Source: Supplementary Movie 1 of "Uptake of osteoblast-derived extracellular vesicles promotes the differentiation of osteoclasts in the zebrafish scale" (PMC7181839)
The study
The scale is a thin bony plate in the skin, which allows bone cells to be imaged live. The authors cut the epidermis area of scales of adult transgenic zebrafish with fine scissors (a cut about 400 µm long), and study how osteoclasts (bone-resorbing cells) and osteoblasts (bone-forming cells) behave and communicate afterwards.

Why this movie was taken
It is part of the basic description of osteoclast-lineage cells in the fractured scale. A trap:GFP fish is filmed by confocal time-lapse from 1 day after fracture. Green is GFP (with a CAAX tag) driven by the osteoclast gene trap (acp5a); no other channel is shown. Single panel. White arrows mark the cells the authors follow. For scales the paper gives one image every 3 or 5 min; which applies here, the total duration and the scale are not stated. No clock, scale bar or fracture-site label is visible in the first and last frames.

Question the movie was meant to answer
How do trap:GFP+ cells in a fractured scale behave over time, in movement, shape, size, brightness and relation to neighbouring cells?

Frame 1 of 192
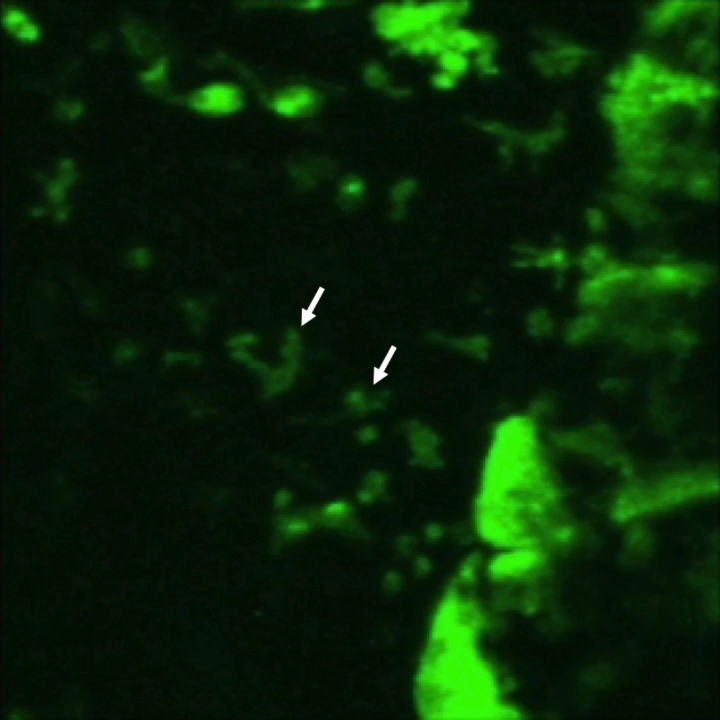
One day after the cut, the fractured scale holds a mixed population of osteoclast-lineage cells, probably at different stages of maturation. A scale is a thin plate of mineralised collagen matrix covered by osteoblasts, which are unlabelled here. Osteoclasts arise from myeloid precursors that migrate, switch on resorption genes and can fuse into large multinucleated cells, which then seal onto bone and dissolve it with acid and enzymes. One of those enzymes, tartrate-resistant acid phosphatase, is encoded by acp5a, so trap:GFP reports that a cell has entered this programme, not that it is resorbing. The CAAX tag anchors GFP to membranes and helps reveal thin processes.

Most trap:GFP+ cells are small, dim and separate; some are rounded, others extend branches, as expected of motile, macrophage-like precursors. The two followed cells are of this kind: one is bent and branched, the other small and lobed. Two brighter oval cells trail slender processes. Much larger, intense bodies, some with smooth, sharp borders, are probably mature, possibly fused osteoclasts spread on matrix or along broken edges, although without a nuclear marker tightly packed cells remain possible.

The movie will test whether the small cells patrol, settle, contact or fuse with neighbours, and whether the large ones stay put. A single frame cannot show movement.

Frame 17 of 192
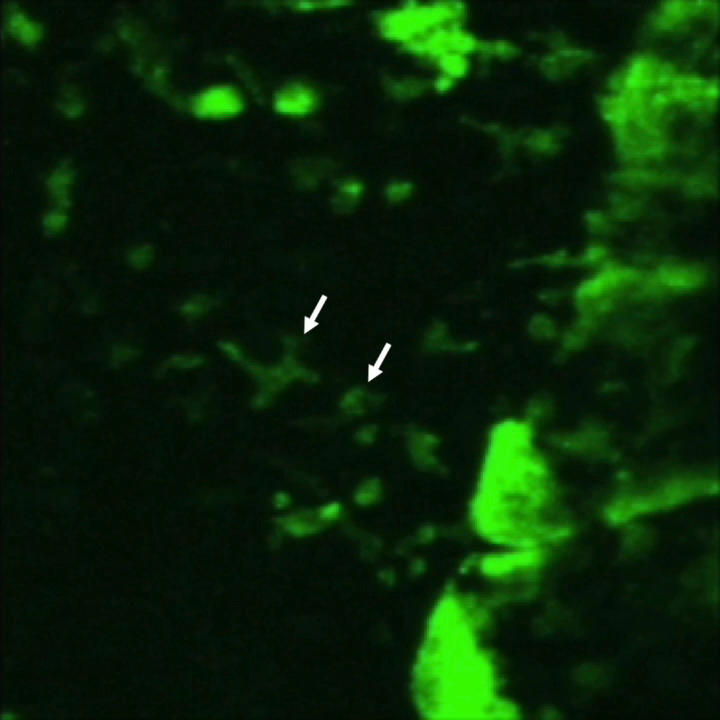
The small trap:GFP+ cells are reshaping their processes more than they are travelling. Over two acquisition steps the branched followed cell has gone from a two-armed bend to a star: its arm farthest from the second followed cell has become thin and straight, its other side has divided, and a new short process points toward that cell. The second cell has drawn in to a compact, ring-like body with one dim lobe, and a separate small round body lies just beside it; a dark gap still divides both from the first cell, so there is no contact yet. Nearby cells also bend, round up or lengthen while staying near their original positions. Such probing is probably driven by branched actin pushing membrane out and myosin-based contraction pulling it back, as in other macrophage-lineage cells; whether the new arm is guided or random cannot be told.

At 3 or 5 min per image these changes took about 6–10 min. The large intense bodies stay anchored, consistent with spread, adherent osteoclasts, but the lobed upper cluster is not passive: it has pushed out a bright arm toward a dim, spread neighbour.

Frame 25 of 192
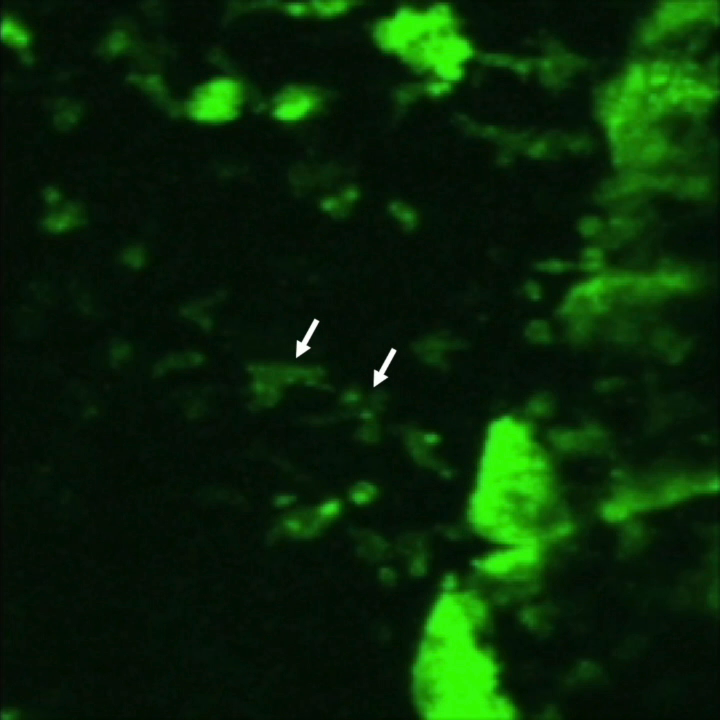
The branched followed cell has switched from long-armed probing to a broader, more compact form. It has pulled in its thin far arm and its upper branch, and its body is now a flattened sheet with a fine process toward the second followed cell; the very straight upper edge may be exaggerated by movement during scanning. The whole change falls between two successive acquired images, so it probably took a few minutes, fast enough for actin disassembly and myosin contraction to empty one arm while membrane spreads elsewhere, with no need for new gene expression.

The second cell has lost its ring and now looks like a few small, dim lobes, one of them where the separate round body lay. The gap between the followed cells has narrowed, mostly through the first cell's process, but contact or fusion is not shown. Other small trap:GFP+ cells also became two-lobed, forked or stretched with little net travel. The large bodies keep their positions, yet the upper cluster's arm has now lengthened into a strand that reaches its dim, spread neighbour, so large osteoclast-like bodies also send out probing contacts, if overlap in depth is not the reason.

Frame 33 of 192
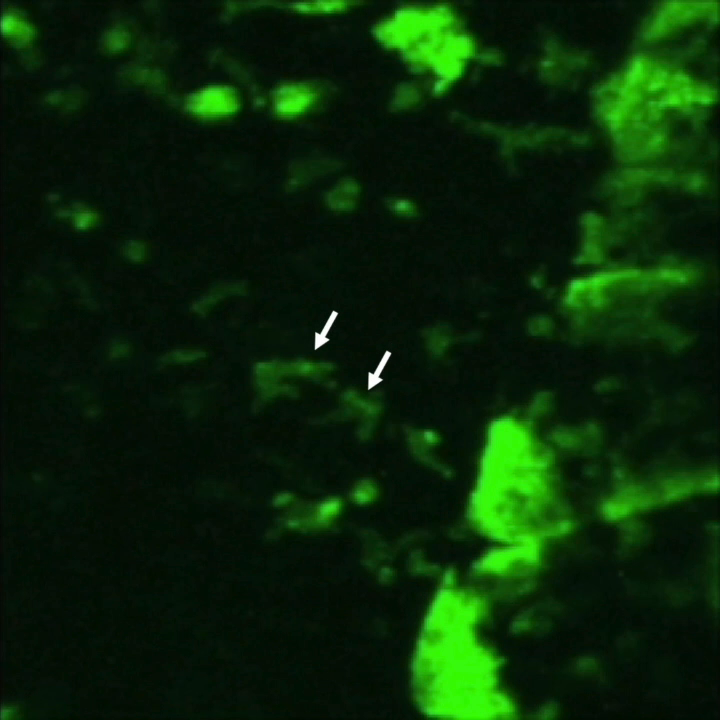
The two followed trap:GFP+ cells have come closer, now through changes in both. The first has opened its flattened sheet into a fork, with a brighter upper arm reaching toward its neighbour, and its body has shifted slightly the same way. The second has gone from separate dim lobes to one continuous branched cell. Those lobes may have been parts of a single thin cell partly out of focus, but one of them lies where a distinct round body stood earlier, so a further small cell could have joined it. Only a narrow dark gap remains between the followed cells; the tips may be close enough to touch, but membrane contact cannot be resolved and the cells have not fused.

All this happened in one acquisition step, and neighbours remodelled as quickly: a V-shaped cell became a curved rod and a two-lobed cell rounded up. The strand from the large upper cluster has shrunk to a stub and let go of the dim, spread cell, so that contact lasted about one image. Such extension and retraction by small and large cells alike suggests ongoing actin-driven probing, so the followed pair's approach could be chance rather than attraction.

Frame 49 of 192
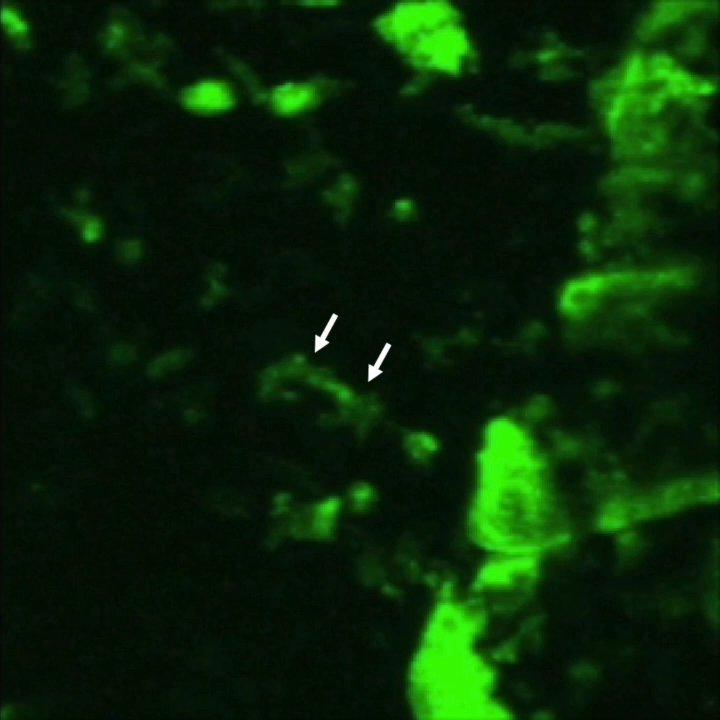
The two followed trap:GFP+ cells now appear to make contact. The first cell arched its upper arm toward its neighbour while the second gathered brighter membrane on the facing side. One acquisition step later, a continuous, brighter strand spans the former gap. The strand is probably an actin-supported process touching or overlapping the other cell; overlapping CAAX-labelled membranes would brighten it without new GFP. Osteoclast precursors can adhere this way before fusing, but fusion needs the two cytoplasms to join, which a membrane marker at this resolution cannot show. Both bodies remain distinguishable, so transient touching or overlap in depth is equally possible.

The neighbouring cell between this pair and the large osteoclast-like body lost its tail toward that body and rounded up, keeping a faint process toward the second followed cell. Its retraction shows that extending toward a large cell does not commit a small one to joining it. The large bodies stay anchored; their altered internal texture could be membrane folding or a focus shift.

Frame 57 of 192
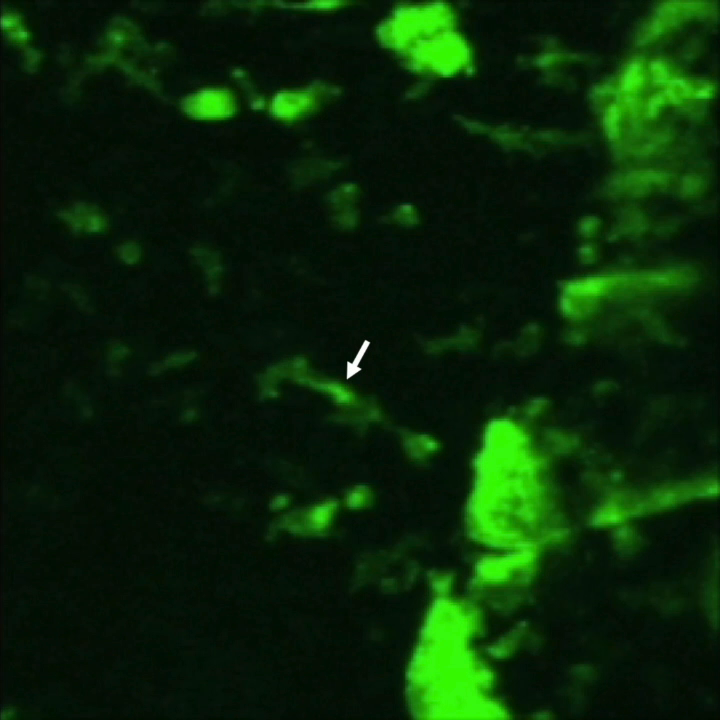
The contact between the two followed trap:GFP+ cells has held for another acquisition step and become firmer, which makes a chance brush less likely. The first cell has withdrawn its small lower branch, and its membrane now runs as one tapered strand into the second, brightest where the gap used to be. Existing membrane has probably gathered there as actin and adhesion molecules stabilise the contact. The authors now mark the pair with a single arrow, suggesting they treat it as one fused cell, but the frame shows only continuous membrane signal; tight adhesion or overlap in depth would look similar, and the outline is still that of two joined bodies.

The neighbouring cell that had rounded up is now teardrop-shaped, its process drawn out toward the second cell until the three form a nearly unbroken chain, pointing away from the large osteoclast-like body. Precursors may therefore link with one another before any joins a large cell. Elsewhere small cells keep reshaping in place, and the large bodies remain anchored.

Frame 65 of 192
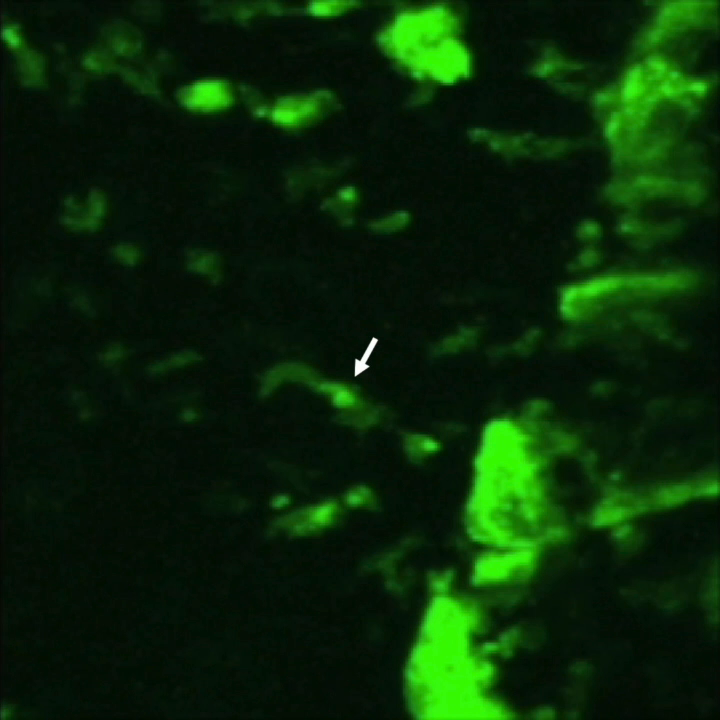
The link between the two followed trap:GFP+ cells has outlasted another acquisition step and is the firmest so far, while the link to the third cell has weakened. The first cell has smoothed its ragged far end into a thin, dimmer arch, and the bright strand at the junction has shortened into a compact spot. Membrane and probably cell body are being drawn toward the junction, perhaps by actomyosin contraction along the joined cells. That would suit early fusion, but also one cell pulling itself along an adhesive contact. Because both cells carry the same GFP, mixing of their contents would not show.

The teardrop-shaped neighbour keeps only a very faint trace of its process toward the pair, about half as bright as before, so that tether is thinning and may be broken. Its brightest membrane faces the large osteoclast-like body without reaching it. A second union may be under way elsewhere: the slim process between the two bright oval cells has shortened, and its bright knob now meets one oval. It could be a slender cell joining, or the oval drawing in its own process. A pointed cell became bean-shaped and another curled into a U, while the large bodies stayed anchored.

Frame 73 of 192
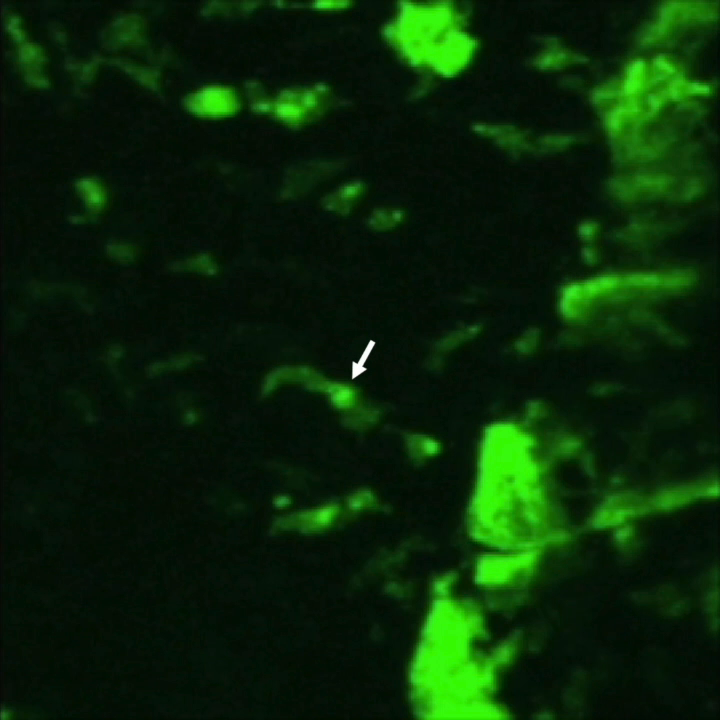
The joined pair of trap:GFP+ cells has entered a quieter phase: its contact persists through another acquisition step while its overall shape barely changes. The first cell keeps its arched arm, and the membrane at the junction has rounded into a bright knot, with the second cell's dim body still beyond it. The adhesion therefore outlasts the rapid probing that produced it. The knot could be folded membrane at a fusion site, two membranes pressed together or a cell body gathering there, but the pair has not rounded into one body, so completed fusion remains unproven.

The third cell stays a separate body, its bright side toward the large osteoclast-like body, but a faint thread still runs toward the pair, so it may be tethered. The slim process beside the bright oval is no longer separate: it has become a small lobe on a larger, knobbly oval, as absorption of a neighbour or retraction of the oval's own process would produce. Other small cells keep remodelling: the U-shaped cell has contracted into a compact, brighter body and the bean-shaped one has shortened. A fine strand between the large body's base and the long process beside it is at its clearest, perhaps a membrane extension, though a slight focus shift could contribute.

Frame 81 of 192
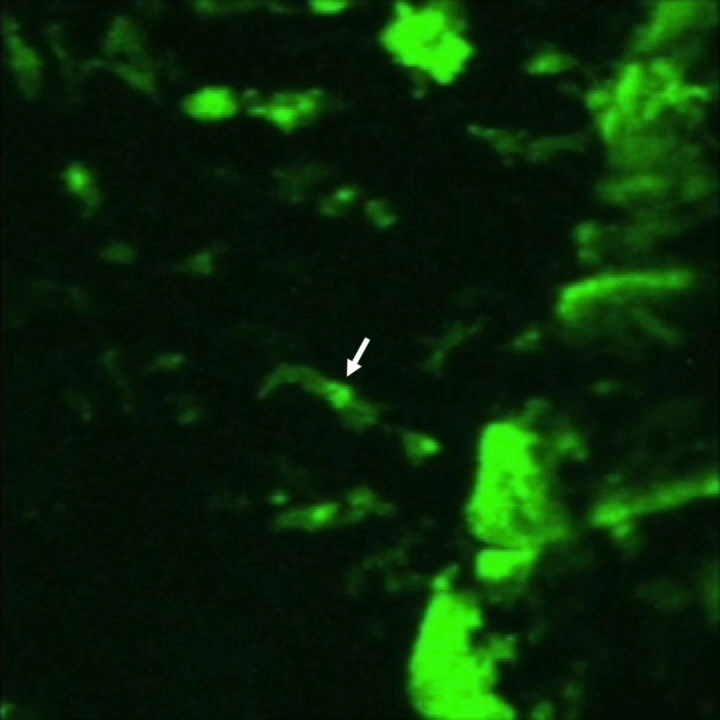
The joined pair of trap:GFP+ cells is starting to look more like one elongated cell. Their contact has lasted another acquisition step, and the rounded knot at the junction has flattened and become less distinct, so the membrane now runs more evenly from the arched arm into the second cell's body. Membrane spreading away from a fusion site could do this, but so could two adherent cells relaxing or shifting in focus; the shared GFP still cannot separate these.

The third cell keeps its bright side toward the large osteoclast-like body and a faint process toward the pair, merging with neither. Elsewhere, a stretched cell has become branched, and a previously curled cell has straightened and shifted its bright part slightly forward, leaving a short tail.

The fine strand from the large body's base toward the long process has dimmed nearly into the surrounding haze, and the veil-like membrane on that side has been partly lost. The large body itself stays put, so its margin appears mobile, although a focus change could contribute.

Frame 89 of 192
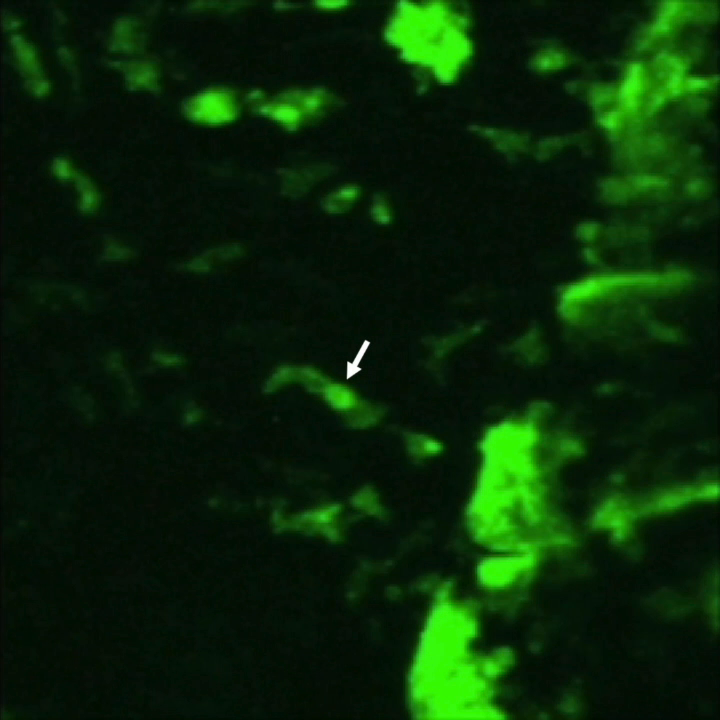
The joined pair of trap:GFP+ cells is consolidating: the contact survives another acquisition step while the arched arm shortens and thickens at its far end. The flattened bright region has become a smooth oval again, so the flattening seen last time was not steady spreading away from a fusion site. It may be a thick cell body rich in internal membranes rather than only folded membrane at the junction. The second cell's dim body remains distinct, leaving fusion unproven.

Below the pair, two lobes that looked almost continuous have separated, one becoming branched and the other triangular. Unless they are parts of one cell leaving focus, that contact was weak or only apparent, which makes the followed pair's persistence more notable. The third cell barely changes, still polarised toward the large osteoclast-like body.

Other small cells keep probing: the recently straightened one has stretched into a dumbbell. The large bodies stay anchored, with one extending its basal margin and another losing its upper spike.

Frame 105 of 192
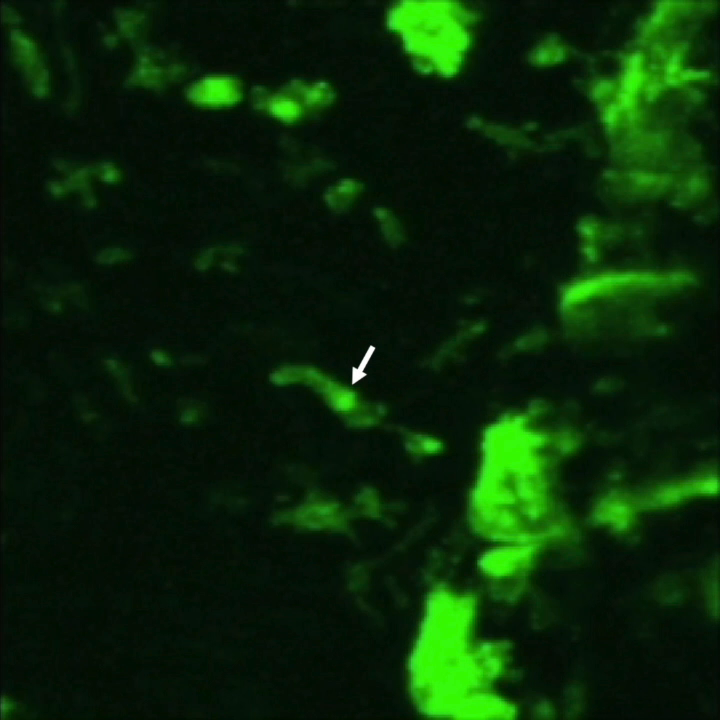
The joined trap:GFP+ pair remains connected through two more acquisition steps and is slowly tightening. Its far arm has lost the downturned hook and ends in a blunt, rounded tip, while the bright oval and the second cell's dimmer body keep their places. Loss of probing at that end suits a cell shortening toward a stable attachment, probably through actomyosin contraction. The outline has shrunk by about a fifth since contact began, yet the pair's total signal has risen by about a quarter, so concentration alone does not explain its brightening. Membrane drawn into focus or newly made GFP are both possible. Two bodies are still recognisable and fusion remains unproven.

The fine process between the second body and the third cell is again as clear as it was at its best, while the third cell's bright side still faces the large osteoclast-like body. This tether waxes and wanes without drawing the bodies together. The two lobes below the pair have likewise approached again, so repeated touching seems common.

Elsewhere, the dumbbell-shaped cell first drew in its upper end, then sprouted several short arms, and one bright oval cell briefly swelled a lobe before becoming compact and knobbly. The large bodies stay anchored, altering mainly at ragged margins.

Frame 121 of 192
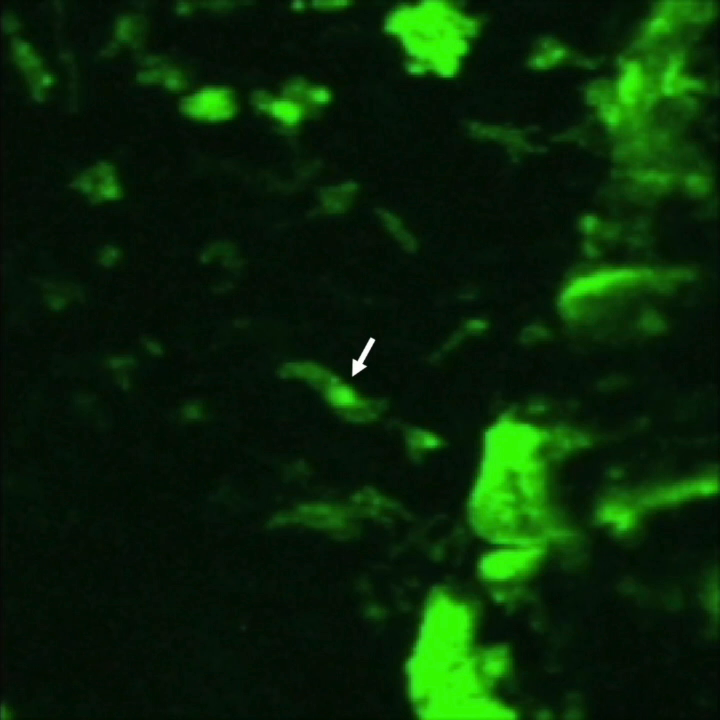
The joined trap:GFP+ pair keeps its contact through two more acquisition steps while its far arm continues to shorten, the blunt tip narrowing to a taper. The bright oval and the second cell's dimmer body hold their places, so membrane is probably being drawn in from the free end while the junction stays fixed. Two bodies still show, which leaves fusion unproven. The third cell has widened into a triangle and its fine bridge to the pair has thinned but can still be traced, so a narrow tether persists without growing into a broad contact.

The two lobes below the pair have drawn out and now overlap almost end to end, though they were farther apart before. The many-armed cell first massed at one end, leaving arms behind, then pulled them in to become compact and slightly displaced. This is how probing can yield a small step, probably through rear contraction. Elsewhere a rod-shaped cell lengthened and a rounded one spread, while the large bodies stayed anchored.

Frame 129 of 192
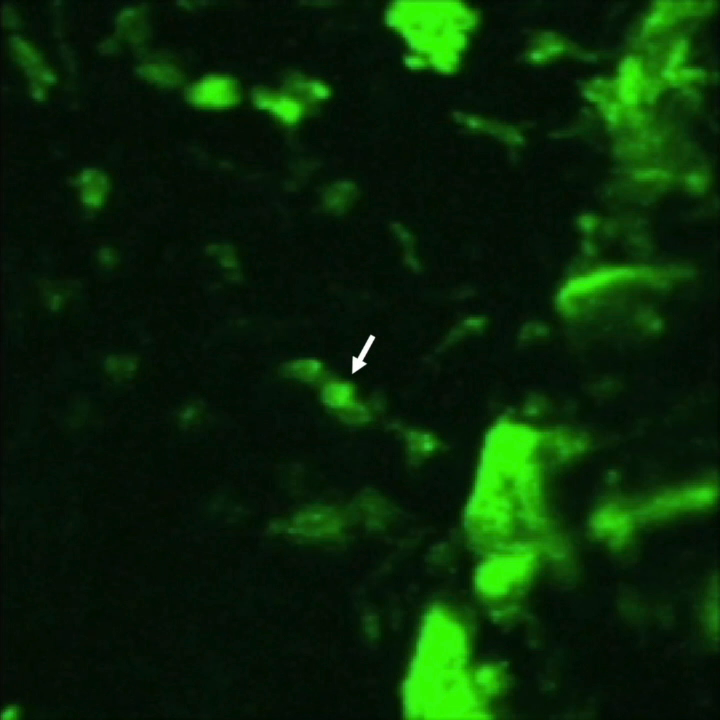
The trap:GFP+ pair stays joined through another acquisition step, but its parts have become more distinct. The far arm has bunched into a bright lobe with a short tapered tip, separated from the now rounder oval by a dim waist, while the second body has drawn in its outer edge. My earlier idea of membrane draining steadily into the junction is therefore too simple: contraction is probably local, and a beaded form could be one elongated cell or several adherent bodies.

The third cell looks patchier and softer, but its brightest membrane still lies toward the large osteoclast-like body, and its process toward the pair is more visible. Its polarity therefore persists through this image, and the duller look probably belongs to the focus shift.

Rounding up seems common here: a triangular cell and a tailed one became ovals, and a branched cell near the large upper cluster smoothed into a rod. The gap beneath the large osteoclast-like body has been replaced by apparent contact with the lobed body below. That may be margin spreading, but outlines are softer here than in any other image and the large bodies have shifted together, so it is not evidence of fusion.

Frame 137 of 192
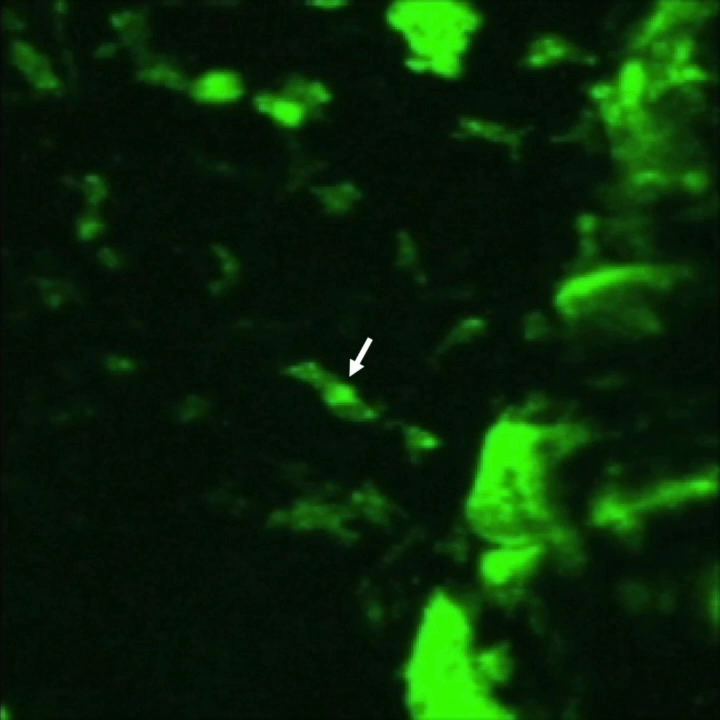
The joined trap:GFP+ pair stays connected through another acquisition step, and its beaded look has gone. The rounded far lobe has drawn out into a narrow taper, the waist has filled in, and the second body now ends in a point, making one spindle with the bright oval in the middle. That favours a single elongated cell or a very tight pair, but such beading reverses within minutes and outlines are sharper here, so fusion is still not shown. The third cell has compacted into a wedge, still brightest toward the large osteoclast-like body, with a faint strand reaching the point of the second body.

Rounding elsewhere was also temporary: one compact cell stretched into two lobes, an oval one grew corners, and a smooth rod forked.

A dark cleft again separates the large osteoclast-like body from the lobed one below, so their earlier contact was brief or only apparent. These large bodies and the long process beside them moved back together to their former places, probably through tissue movement rather than migration.

